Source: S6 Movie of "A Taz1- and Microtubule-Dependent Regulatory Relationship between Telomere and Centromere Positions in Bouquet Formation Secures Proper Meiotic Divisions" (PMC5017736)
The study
The authors use Schizosaccharomyces pombe to ask how the positions of telomeres and centromeres at the spindle pole body (SPB, the fungal centrosome equivalent) are related in meiosis, and whether this matters for the meiotic divisions. They film living zygotes of wild type and mutants.

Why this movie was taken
It shows one zygote lacking Bqt1 (bqt1Δ), a protein needed for telomeres to gather at the SPB, for comparison with wild type. Green is GFP-tagged Sid4, an SPB component. Magenta is two mCherry-tagged proteins in the same colour: Atb2 (α-tubulin, microtubules) and Cut11 (a nuclear pore component marking the nuclear periphery). Green and magenta overlap looks white. Single panel; each frame is a deconvolved maximal projection of eight planes 0.4 µm apart, one every 5 min at 25°C, 30 frames. The red label at lower left runs from 0/1/19 to 0/1/48; it seems to be an image index, not minutes. No scale bar.

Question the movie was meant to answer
How do the microtubules, the SPB and the nuclear periphery behave during meiosis in a zygote without Bqt1?

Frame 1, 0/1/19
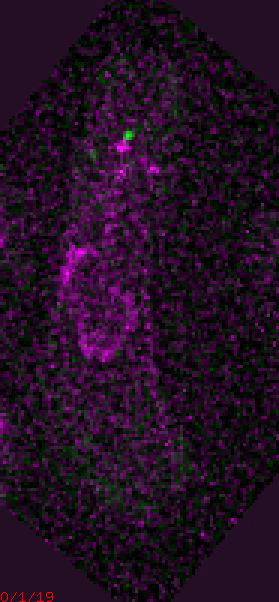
A fission yeast zygote carries one diploid nucleus through meiotic prophase and then two divisions. In wild type, Bqt1 helps connect telomeres to the SUN-KASH bridge across the nuclear envelope, gathering them at the SPB. Dynein pulling on microtubules from the SPB then sweeps the nucleus back and forth, the horsetail movement that helps homologues pair. Afterwards the duplicated SPBs enter the nuclear envelope, separate and build the meiosis I spindle. Other work shows that contact of telomeres, or of centromeres in their place, with the SPB promotes this insertion and spindle assembly [PMC8435293]. Without Bqt1 the telomeres do not gather there, so the movie probes whether the SPB, envelope and spindle still cooperate.

This zygote is probably still in horsetail prophase. Sid4 marks a single focus, so the SPBs have not visibly separated, and no spindle bar crosses the nucleus. Cut11 outlines an elongated nucleus in mid-cell, while the SPB lies well beyond that rim, toward one cell end. A small mCherry patch beside it is probably microtubules, though Cut11 shares that colour. The SPB seems to be pulled without bringing the bulk of the nucleus along, as expected if the chromosomes are poorly anchored to it. A faint, broken mCherry trail runs back from the SPB to the near end of the nucleus; it could be an envelope tether still joining the two, or trailing microtubules.

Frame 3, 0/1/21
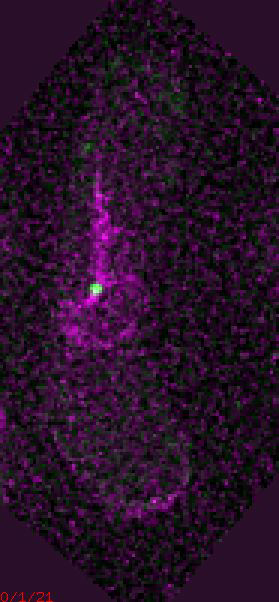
The SPB is still being swept through the cytoplasm while the bulk of the nucleus stays in mid-cell, which strengthens the reading of horsetail prophase with weak coupling between the two. Within about 10 min the single Sid4 focus passes from one side of the nucleus to well beyond its other side, then returns to the nuclear rim. In wild type, telomeres held at the SPB make the nucleus lead with that end and stretch behind it. Here the Cut11 outline instead becomes rounder, so little of the pulling force seems to reach the chromatin.

While the SPB is on the far side, an mCherry strand still runs from the nucleus toward the cell end it left. With the SPB back at the rim, a long, brighter Atb2 bundle occupies that place, and a fainter line curves along the opposite cell end, so the array probably contacts both halves of the zygote. Dynein anchored at the cortex probably pulls on such microtubules, although pushing by growing microtubules could also contribute. At 5-min sampling, turns between frames would be missed. Sid4 still marks one bright focus and no bipolar spindle has formed, so meiosis I has not visibly begun.

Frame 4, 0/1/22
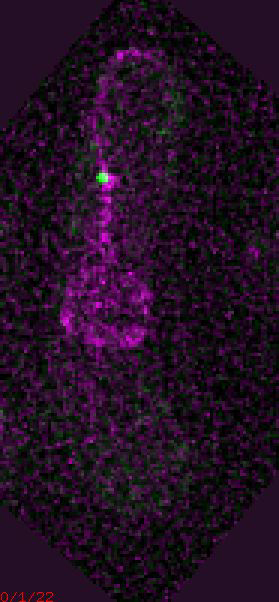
The SPB is being pulled toward the cell end that its microtubule bundle reached toward in the last frame, and the nucleus again stays behind. In 5 min the single Sid4 focus leaves the nuclear rim and travels more than a nuclear diameter, while Cut11 still outlines a broad, rounded nucleus in mid-cell.

The direction favours pulling: growth of that leading bundle against the near end would have pushed the SPB away. The fainter mCherry line ahead of the SPB now curves along the cell end, probably as Atb2 microtubules lying against the cortex, where dynein could reel them in. Microtubules pushing from behind could still help.

A thin strand joins the SPB to the nucleus. It could be trailing microtubules, or nuclear envelope drawn out as the tether suggested earlier; the shared mCherry colour cannot separate them. Either way, the bulk of the nucleus does not follow. With one Sid4 focus and no spindle, horsetail prophase probably continues.

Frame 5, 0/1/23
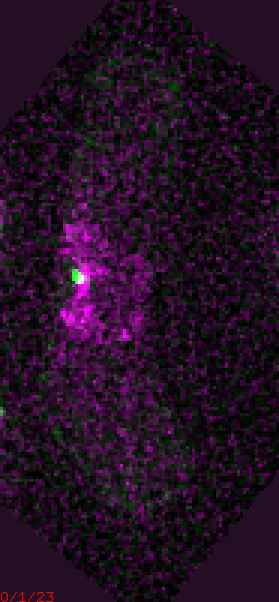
The SPB has returned to the nucleus, and the microtubule array that led it away is no longer detectable. The single Sid4 focus travels back by roughly a nuclear diameter to one flank of the nucleus, which again stays in mid-cell. The line curving along the cell end and the strand joining the SPB to the nucleus both disappear. No long bundle now reaches the opposite end, so the return may be elastic recoil along an envelope tether after the leading microtubules let go or depolymerised. A brief pull from the other side, missed between frames, would also fit.

A short, bright mCherry streak now lies against the SPB and overlaps Sid4. It could be remaining microtubule stubs, a new array starting to grow or concentrated Cut11. In wild type, long cytoplasmic microtubules disassemble before the meiosis I spindle forms, so horsetail prophase may be ending. However, one frame cannot exclude a pause between sweeps, and Sid4 remains one focus without a bipolar spindle.

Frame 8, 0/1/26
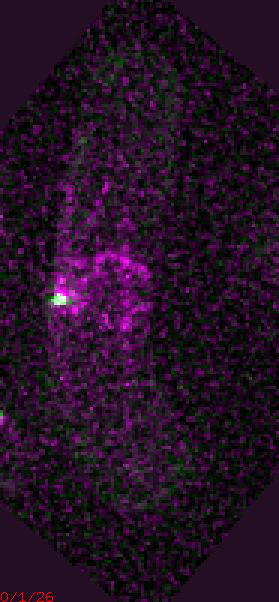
The zygote is still in horsetail prophase: the SPB grows a new long microtubule array and keeps moving, so the loss of microtubules noted last time was probably a pause between sweeps rather than the end of this phase. Over 15 min the single Sid4 focus slides along one flank of the nucleus to its far corner, then returns about halfway. As it returns, an Atb2 bundle extends past the nucleus toward the cell end ahead of it, consistent with renewed dynein pulling. By now that bundle has faded to thin traces and the SPB sits just outside the flank.

These excursions are shorter than the earlier ones and stay close to the envelope, perhaps because fewer microtubules are engaging the cortex. The Cut11 outline remains broad and in mid-cell, so the SPB still moves around the nucleus instead of leading it. Sid4 now looks slightly elongated, but motion could explain that; no separated SPBs or spindle are visible.

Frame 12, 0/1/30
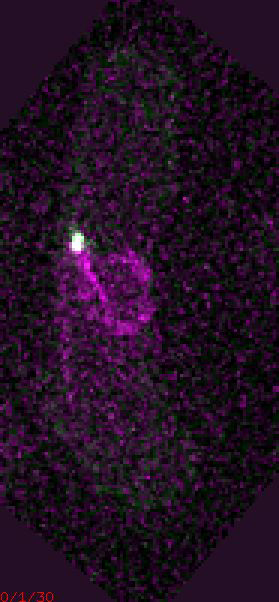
The zygote may now be leaving horsetail prophase and starting to build meiosis I microtubules, but from one pole only. Over these 20 min, the SPB first lingers at the nuclear flank, with Cut11 briefly tapering toward it, which supports an envelope connection. It then shifts about half a nuclear diameter along the flank and almost stops, as an mCherry signal builds up over Sid4. A short streak there is followed by a straight bar running from the SPB across the nucleus toward its far side.

The bar is probably an Atb2 bundle. If it lies inside the nucleus, at least part of the SPB has gained access through the envelope; in projection, microtubules on the nuclear surface or a Cut11-lined fold would look similar. Sid4 marks only the outer end, so this is not a bipolar spindle. The slightly elongated focus could hold duplicated, unseparated SPBs. A trailing cytoplasmic bundle in late horsetail movement remains possible.

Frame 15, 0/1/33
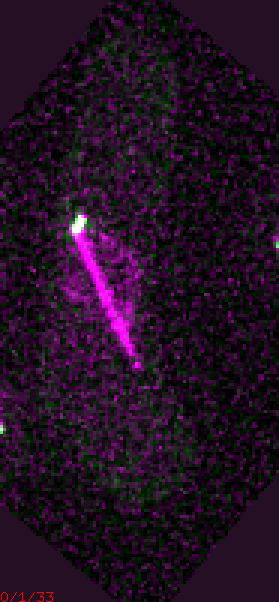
The zygote has most likely left horsetail prophase and is building a monopolar meiosis I spindle. Over 15 min the Atb2 bar becomes brighter and thicker, so microtubules are probably being added and bundled, and it roughly doubles in length. A faint extension first passes the far nuclear rim, then fills in to a tapering tip well beyond it. No other long arrays are detectable and the SPB moves only slightly outward, which makes the trailing horsetail bundle suggested earlier less likely.

Sid4 stays at one end only, so no opposing pole is visible. Its focus now looks elongated, even two-lobed, consistent with duplicated SPBs that have failed to separate, perhaps because one or both did not insert properly. Without telomeres at the SPB, that insertion step may have failed.

Cut11 still outlines the nucleus. The protruding bundle could be stretching the envelope outward, piercing it or running along its surface; the shared mCherry colour cannot decide.

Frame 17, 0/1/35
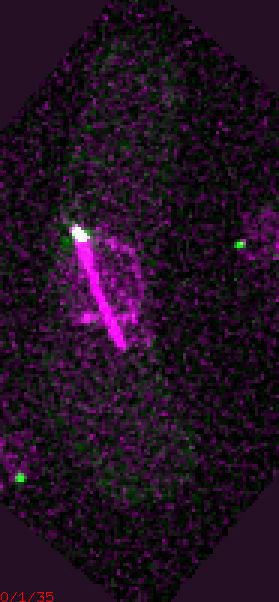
The monopolar microtubule array is still present but has stopped elongating. Over 10 min the Atb2 bundle shortens by roughly a sixth and its thin, tapering tip becomes blunt, while its base at the SPB thickens slightly. Probably the long plus ends depolymerise while microtubules keep forming or bundling near the pole; tilt of the bundle in projection could account for part of the shortening.

No Sid4 focus caps the far end, so nothing there opposes the single pole. The elongated Sid4 focus rocks about the bundle: it leans across it one way, comes nearly into line 5 min later, then leans the other way. That fits two unseparated SPBs swivelling together on one microtubule base, though their separate outlines are not resolved. The mCherry overlapping Sid4 could be Atb2, or Cut11, which in mitosis gathers at the SPB from prophase to mid-anaphase [PMC5981266].

Cut11 now shows a clearer nuclear rim, crossed by the bundle, with no visible envelope sleeve around the protruding tip. That slightly favours piercing or surface contact, but a tight sleeve would be hidden by the bright tubulin.

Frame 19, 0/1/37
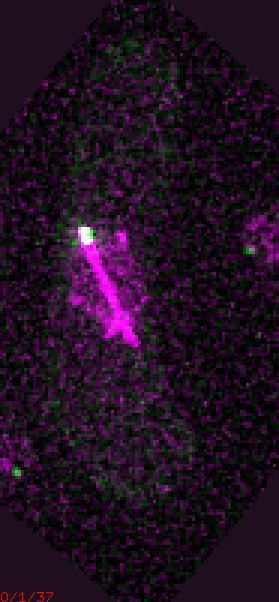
The monopolar spindle persists, and its microtubules neither regain length nor find an opposing pole, so the array seems to have stalled. Over 10 min the Atb2 bundle keeps nearly the same length and swings only slightly. Sid4 remains a single focus at one end. It is about as elongated as before but now lies nearly in line with the bundle, so it has swivelled again; duplicated SPBs, if present, have not come apart.

The main change is at the far end, where the bundle meets the nuclear rim. A bulge appears on one side, then a short fork beside the tip. Plus ends that are no longer held together may be splaying, or Cut11-bearing envelope may be gathering around the bundle.

The rim, faint and patchy, now seems to slope toward the fork, and less of the tip projects beyond it. That shifts the balance away from the slight preference for piercing in the last note, toward a bundle inside the nucleus pushing the envelope outward, though the shared mCherry colour leaves this unsettled.

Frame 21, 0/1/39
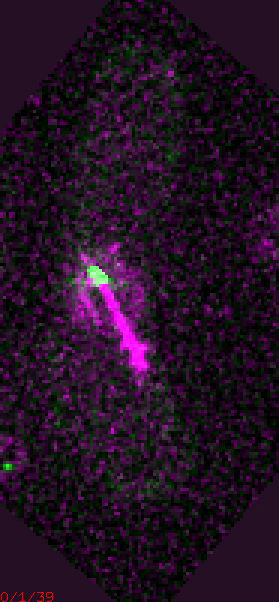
The monopolar spindle is now sliding lengthwise, SPB included, rather than growing. Over 10 min the single Sid4 focus advances along the bundle's axis by about a third of the bundle's length, while the far tip advances less, so the Atb2 bundle becomes slightly shorter. The fork first folds against the shaft and then becomes a thick knob, probably microtubules rebundling or envelope gathered around the tip.

The faint Cut11 signal follows only partly. The SPB, until now at the nuclear edge, comes to lie inside the Cut11 outline, with fragments behind and beside it, and roughly the distal half of the bundle projects beyond the nucleus. That reverses the reduced protrusion in the last note and weakens its case for envelope pushed outward. The array may be moving over the nuclear surface or through the envelope, although a rim indented by the SPB would look similar in projection.

Less mCherry overlaps Sid4. In the wild-type zygote filmed the same way, mCherry at the SPBs also falls as anaphase I begins, so this cell may be reaching the same stage without a second pole. Sid4 elongates again and a diffuse Sid4 haze thickens around it, but no second pole separates.

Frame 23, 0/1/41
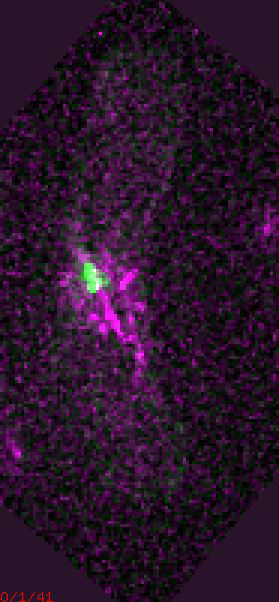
The monopolar spindle is now coming apart without ever having become bipolar. The far end of the Atb2 bundle first bends into a hook beyond its thick knob. Within the next 5 min the shaft thins and shortens, the knob disappears and only a faint, broken trail remains toward the former tip. Loss of so much polymer suggests regulated disassembly, perhaps as the cell exits meiosis I despite the defective spindle, although collapse of an unstable bundle would look similar.

Short mCherry rods and spots appear beside the shaft, and a spur lies behind the SPB. They could be spindle fragments, new cytoplasmic microtubules or Cut11-rich envelope. Sid4 stays at the same end as an irregular, elongated cluster, so its components may be loosening, but no distinct second pole moves away.

Before the collapse, faint Cut11 again flanks the bundle almost to the knob, so the nucleus covers more of it than 5 min earlier, and the SPB remains inside the Cut11 outline. The envelope is therefore still being reshaped around the array as it fails.

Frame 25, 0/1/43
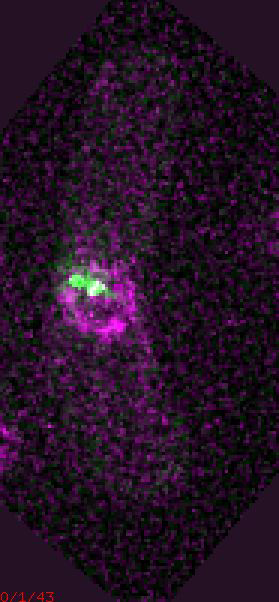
The zygote has dismantled its monopolar spindle and still holds a single nucleus, so meiosis I has probably ended without dividing it. Within 5 min the Atb2 shaft is gone, leaving a thin strand outside the nucleus that then fades to a trace. Cut11, patchy at first, resolves into a compact, nearly closed ring, so the envelope is largely intact or has resealed. A bright patch on the rim opposite the SPB could be clustered Cut11, folded envelope or leftover tubulin.

Sid4 turns across the nuclear edge and stretches into two touching lobes, the clearest sign yet of two SPBs. They may be the old pair, loosening now that the bundle is gone, or SPBs preparing for meiosis II. Total Sid4 around them has roughly doubled since the bundle stalled, partly as a diffuse haze. Sid4 also increases between the divisions in the wild-type zygote, which supports an exit from meiosis I. Only the inner lobe overlaps strongly with mCherry. If that is Cut11, one SPB may be inserted in the envelope and the other not, which could explain the missing second pole; tubulin there, or rim overlapping in projection, would look similar.

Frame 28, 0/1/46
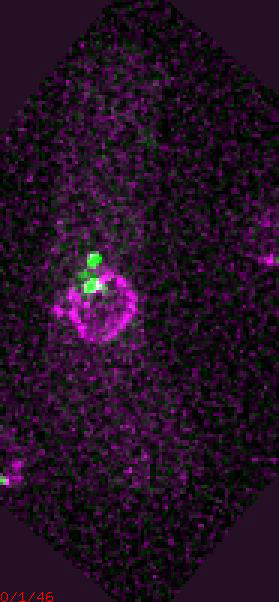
The SPB material splits into two distinct Sid4 foci, but without a visible spindle, so the separation does not make a bipolar array. The lobes first merge into one elongated cluster, then come apart within the next 5 min and stay about a third of a nuclear diameter apart. No Atb2 bar joins them, so spindle sliding is an unlikely cause; loosening of a bridge between SPBs, or pulling by microtubules too faint to see, is possible. The Sid4 haze is strongest as the foci part, then thins sharply in the following 5 min.

At first, faint Cut11 tapers toward the outer focus. The nucleus then rounds up and leaves that focus outside the rim, probably detached from the envelope or joined by a thin tether. The inner focus stays at the rim, with mCherry on its nuclear side, supporting the idea that only one SPB is inserted. A fainter Sid4 spot between them may be another SPB or a fragment; defective SPBs eventually fragment in other bqt1Δ zygotes [PMC5674143].

Cut11 forms a smoother ring around one undivided nucleus, interrupted near the inner focus. No meiosis II spindle is visible yet. The earlier patch opposite the SPB did not last.

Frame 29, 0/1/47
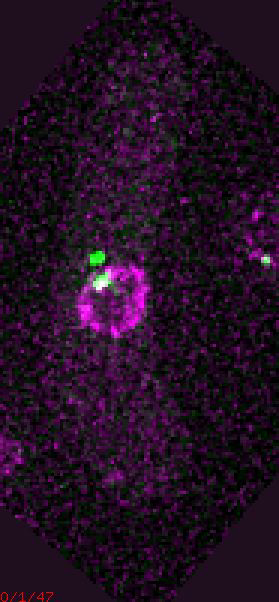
The two SPBs now differ sharply: the inner one is gathering mCherry while the outer one has none visible, so only the inner one looks ready to work as a meiosis II pole. In 5 min, the mCherry that sat only on the nuclear side of the inner Sid4 focus comes to overlap nearly all of it, and the focus lengthens along the rim, where it fills much of the earlier gap. In the wild-type zygote, a similar rise at each nucleus's SPB comes about 5 min before a bipolar meiosis II spindle appears. It fits Cut11 gathering at an SPB inserted in the envelope, or Atb2 beginning to polymerise there; the shared colour cannot separate them, and rim lying over the SPB in projection could add to the overlap.

The outer focus stays just outside the nucleus, no further from the inner one than before, and remains probably uninserted. The fainter Sid4 spot between them is gone, perhaps merged into the inner focus. No spindle bar is visible, and Cut11 still encloses one undivided nucleus.

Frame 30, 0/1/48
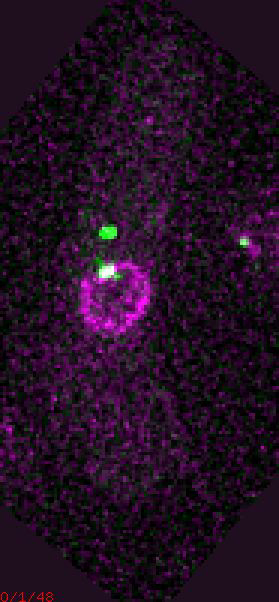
The outer SPB is moving away from the nucleus, so the zygote ends the movie with one SPB at the envelope and another that is probably free in the cytoplasm. In 5 min the distance between the two Sid4 foci grows from about a third to about half a nuclear diameter. No Atb2 bar links them, so a spindle is not visibly pushing them apart. Faint cytoplasmic microtubules, or drift after a tether broke, could move the outer one. Uninserted SPBs displaced into the cytoplasm have been seen by electron microscopy in other bqt1Δ cells [PMC8435293].

The inner focus becomes compact and overlaps mCherry almost completely, set into the Cut11 rim. This strengthens the case that it is inserted, though nascent tubulin would look similar. Faint Sid4 spurs flank it, so the earlier spot may not have merged fully; they could be SPB fragments.

Cut11 still encloses one undivided nucleus, and meiosis II has not visibly begun about 30 min after the bundle was lost; the wild-type zygote builds its meiosis II spindles about 20 min after the first spindle goes. Losing the outer SPB need not prevent a bipolar spindle: after induced Bqt1 loss elsewhere, one SPB dislodged from a monopolar spindle and the other divided and made a bipolar one [PMC5674143].

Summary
In fission yeast meiosis, the SPB organises the microtubules that move the prophase nucleus, then duplicated SPBs enter the nuclear envelope and build a bipolar spindle. Bqt1 helps bring telomeres to the SPB; in other work, telomere or centromere contact promotes SPB insertion and spindle assembly [PMC8435293].

Counting 5 min per frame from 0/1/19, one Sid4 focus swept widely for about 20 min, then made shorter moves along the nuclear flank until about 35 min, while the Cut11-bounded nucleus stayed in mid-cell. Pulling on the SPB therefore barely moved the bulk of the nucleus. By about 55 min (0/1/30) microtubules began bundling from the SPB across the nucleus. The bundle lengthened until about 70 min, shortened slightly, then stalled, with no Sid4 at its far end: probably a monopolar meiosis I spindle. It slid lengthwise at 90–100 min, and its shaft was gone by about 115 min (0/1/42), leaving one undivided nucleus. Sid4 split into two foci by 130 min (0/1/45). At 145 min one lay at the envelope, overlapping mCherry, and the other lay outside without visible mCherry.

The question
Without Bqt1, the SPB moved largely independently of the nucleus (0/1/19–0/1/26), microtubules formed a one-ended bundle instead of a bipolar spindle (0/1/30–0/1/41), and the nuclear periphery ended as one closed-looking, undivided ring (0/1/43–0/1/48). In the wild-type zygote filmed the same way, the SPB leads a stretched nucleus, two Sid4 foci cap a bipolar spindle within about 5 min of separating, the nucleus divides, and meiosis II spindles form about 20 min after the first is lost. The movie answers the question partly. SPB position, bundle growth and loss, and the absence of nuclear division are clear. SPB insertion, envelope piercing and whether the bundle ran inside the nucleus remain unresolved, because Atb2 and Cut11 share a colour and the images are projections. Meiosis II is not seen. One zygote cannot show how common this is or prove that lost telomere contact causes it; monopolar spindles are one of several defects reported after Bqt1 loss [PMC5674143].

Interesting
1. The two SPBs become unequal: the inner one overlaps more mCherry from 0/1/43, apart from a brief merger at 0/1/44, and it alone has any by 0/1/47. Perhaps only one inserted, leaving the other inactive. The asymmetry is clear, its cause moderately likely. Separately coloured Cut11 and Atb2, or electron microscopy, would test insertion; old- and new-SPB labels would show whether age matters.

2. The SPBs separate after the bundle is gone, without a visible spindle between them (0/1/45–0/1/48). Bridge cleavage, followed by movement along faint cytoplasmic microtubules or drift, could explain this; a similar dislodged SPB followed a monopolar spindle after induced Bqt1 loss [PMC5674143]. I am confident of the separation, unsure of the mechanism. Faster, brighter tubulin imaging, a bridge marker, microtubule depolymerisation and longer filming would help.

3. The Cut11 outline encloses roughly a third less area at the end than in most prophase frames, and is rounder (0/1/19–0/1/29 versus 0/1/48). The nucleus could have lost volume or envelope, or simply relaxed from an elongated shape; prophase outlines vary and projection could mislead. Confidence is low. Three-dimensional volume measurements, a soluble nuclear marker to detect leakage and a histone marker to find chromatin outside the rim would distinguish these.

